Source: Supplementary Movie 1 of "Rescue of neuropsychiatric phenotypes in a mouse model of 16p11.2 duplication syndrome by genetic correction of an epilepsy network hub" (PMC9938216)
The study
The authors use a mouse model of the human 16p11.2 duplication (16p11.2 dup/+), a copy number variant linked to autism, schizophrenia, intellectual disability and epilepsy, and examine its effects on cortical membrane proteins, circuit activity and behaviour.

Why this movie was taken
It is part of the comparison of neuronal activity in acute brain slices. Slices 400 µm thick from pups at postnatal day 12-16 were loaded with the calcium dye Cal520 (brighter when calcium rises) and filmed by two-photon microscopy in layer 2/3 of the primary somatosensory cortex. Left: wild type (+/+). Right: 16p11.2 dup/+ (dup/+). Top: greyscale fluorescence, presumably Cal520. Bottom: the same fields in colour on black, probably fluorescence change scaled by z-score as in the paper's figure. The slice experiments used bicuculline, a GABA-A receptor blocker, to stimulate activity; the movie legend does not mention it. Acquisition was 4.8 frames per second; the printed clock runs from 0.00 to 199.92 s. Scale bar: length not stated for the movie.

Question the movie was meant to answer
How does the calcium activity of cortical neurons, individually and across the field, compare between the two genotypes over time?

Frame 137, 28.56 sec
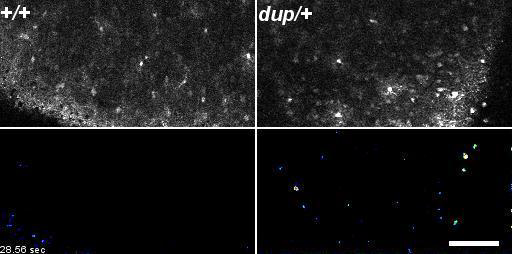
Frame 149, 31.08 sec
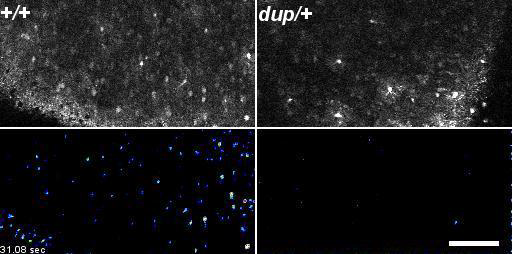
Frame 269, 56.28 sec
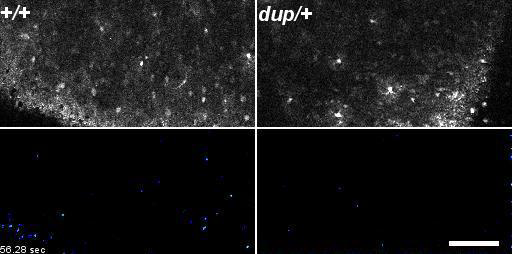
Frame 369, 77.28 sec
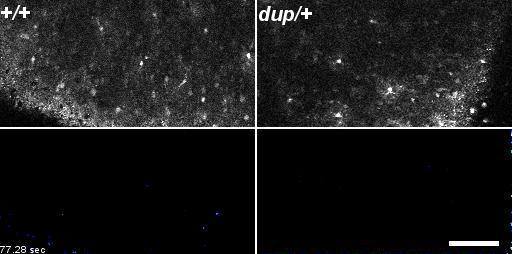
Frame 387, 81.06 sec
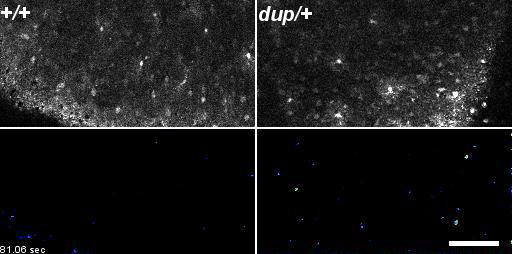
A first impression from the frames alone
Dup/+ calcium tails may outlast the burst more after long pauses than after short ones, although recruitment looks constant. Seen by eye: after the ~52 s pause, many bright cells remain 2.1 s after onset (79.80 s) and a good number at 3.4 s (81.06 s). After the ~19-20 s pauses, only weaker scattered cells remain at 2.5 s (99.12, 151.62 s). After the ~33 s pause, dozens are still strong at 1.7 s (131.04 s), whereas the notes have most cells below threshold at the same delay in the burst after 19 s (98.28 s). At 199.92 s, 1.3 s into the burst after ~50 s, many cells are still strong, whereas the notes call the burst after ~20 s much reduced at that delay (150.36 s). Established knowledge: synaptic depression and slow potassium currents recover over seconds. Inference: ignition may be all-or-none while firing within each burst depends on recovery, so 19 s may not be full recovery as the notes suggest.

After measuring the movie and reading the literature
Bursts after long pauses look slightly bigger
In one brain slice from a mouse with the 16p11.2 duplication, five synchronized bursts tended to give a somewhat larger calcium signal after longer pauses, but the claimed longer tail is not secure, the wild-type slice cannot be told apart, and the relation is already described for cortical networks.

What failed comes first. The reader proposed that calcium tails in the dup/+ slice last longer after longer silence. The second long-pause example, 199.92 s after 49.6 s, is almost identical to 150.36 s after 19.7 s: 993 against 976 lit pixels. Decay speed hardly differs at matched levels, the ranking of the slow tail changes with the baseline, and the tail can be measured for only four bursts with a known pause. Tests in more slices, with evoked bursts or at the full frame rate, could not be run.

What remains is a difference in burst size. Nearly the same number of cells lights up in 6 of 6 bursts, 113-132 blobs on the first sample. The burst after 52 s is clearly larger than the next, after 19 s, and the burst after 33 s lies between. Over five pauses the early integral of 128 cells follows pause (r2 0.66) better than time (0.14), but the two-sided permutation p is 0.083. In the neuropil all 5 of 5 bursts fall in the order of their pauses (r2 0.87, two-sided p 0.008), though this test was added late and is uncorrected.

The striking frames are exaggerated by sampling and threshold. The 96.6 s burst was probably caught later after its onset, and phase alone can change the +1.26 s reading 1.34 fold. A model with free onset and one common size still fits worse than one with separate sizes. Drift and clipping do not explain the difference. A decline with time remains possible for cells.

The source passages do not analyse this. Fig. 3b very probably shows these six bursts; 1 of 3 plotted neurons follows the pause order. Its time bar implies gaps about 1.43 times longer than the movie clock, unresolved. In Supplementary Fig. 4b the burst after the longest silence is not clearly the tallest. Wild type shows no significant relation, yet its slope is compatible with the dup/+ slope, so nothing genotype-specific can be claimed.

The likely biology is ordinary: near all-or-none ignition with a modest effect of recovery on size. Preceding interval predicting burst length was reported for cortical cultures (PMC3240185). Mechanism is untested; glutamatergic depression in this layer recovered within 4 s in one slice study (PMC10560857), so slower adaptation is at least as plausible. Five pauses in one slice are a hint, not a finding.

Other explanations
1. Sampling phase plus a hard z-score threshold (about 20% as the whole explanation; very likely exaggerates the visual contrast). For: at 96.6 s the first sample is 13% above the second, unlike the other five bursts, so it was probably caught later after onset; phase alone gives up to 1.34 fold at +1.26 s and up to 1.37 fold in the early integral, more than the spread of about 1.16 fold seen in cells. Against: shared-size fits with free onset are clearly worse, though they assume a fixed kernel. The skipped frames could not be read, so this is not settled.
2. Rundown, bleaching or change of state with time (about 12%). For: over all six bursts r2 with time is 0.47 in cells, and the late burst is small in cells despite a 49.6 s pause. Against: 96.6 s lies below the later 129.36 s burst; neuropil r2 with time is 0.00 for the five known pauses (0.27 for six).
3. Residual calcium or a rising baseline subtracts from the tail after short pauses (about 8% as the whole explanation; contributes to the slow tail). For: rank changes with baseline. Against: the early integral still differs.
4. Drift or focus: rejected, 0.1 px or less. Saturation: clipping is equal across bursts, and little-clipped cells give a similar r2 of 0.63.

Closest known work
Nearest: PMC3240185 (opened), Weihberger et al. 2011, rat cortical cultures on electrode arrays. The preceding interval best predicted the length of the next network burst; evoked response length rose and saturated with preceding inactivity; stimulus-response modulation persisted under GABA-A block; attributed to depression and recovery. Same: interval-dependent burst output. Differs: cultures, spikes not calcium, no 16p11.2 model. What is left as new: only that the pattern may hold in one bicuculline-treated dup/+ slice.
PMC3795681 (opened in part): bicuculline-treated cortical cultures, all-or-none network spikes; first of each series varies under 4%, later ones weaker from fatigue. Same: near-constant recruitment. Differs: magnitude is nearly constant after long silences, which speaks against our reading.
PMC10560857 (opened in part): mouse barrel cortex L2/3; burst-induced depression of glutamatergic currents decayed in under 4 s, GABAergic over 11 s. Awkward for simple glutamatergic depression at 19 s or more, although its stimulus was 10 pulses at 10 Hz.
Tabak et al. 2001 (PMC6762295, not opened; cited in PMC3240185): activity-dependent network depression in developing spinal cord.
PMC4635428 (abstract only): Xenopus, second swimming episode shorter depending on interval; sodium pump.

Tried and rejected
Could not be run: full 0.21 s sampling (every second frame decoded), more slices, evoked bursts at set delays, spikes per burst.
Row and column bands as a raster clock for onset: no clean gradient. Model with free duration and free onset: degenerate, parameters at bounds; duration was then fixed over a range. Log-slope decay times: differences shrink at matched levels. Total-integral permutation p (0.025) is not used because it included a model value for the cut-off last burst. Wild type: peak, half-width, area and tail show no significant relation with pause (8 pauses; rho 0.24, -0.60, 0.38, 0.12; half-width runs the other way), although the shortest pause (8.4 s) gave the smallest peak and area. Movie 2: one event per genotype. A figure in my first submission (81.06 s: 5 blobs) was misread and is corrected to 3.

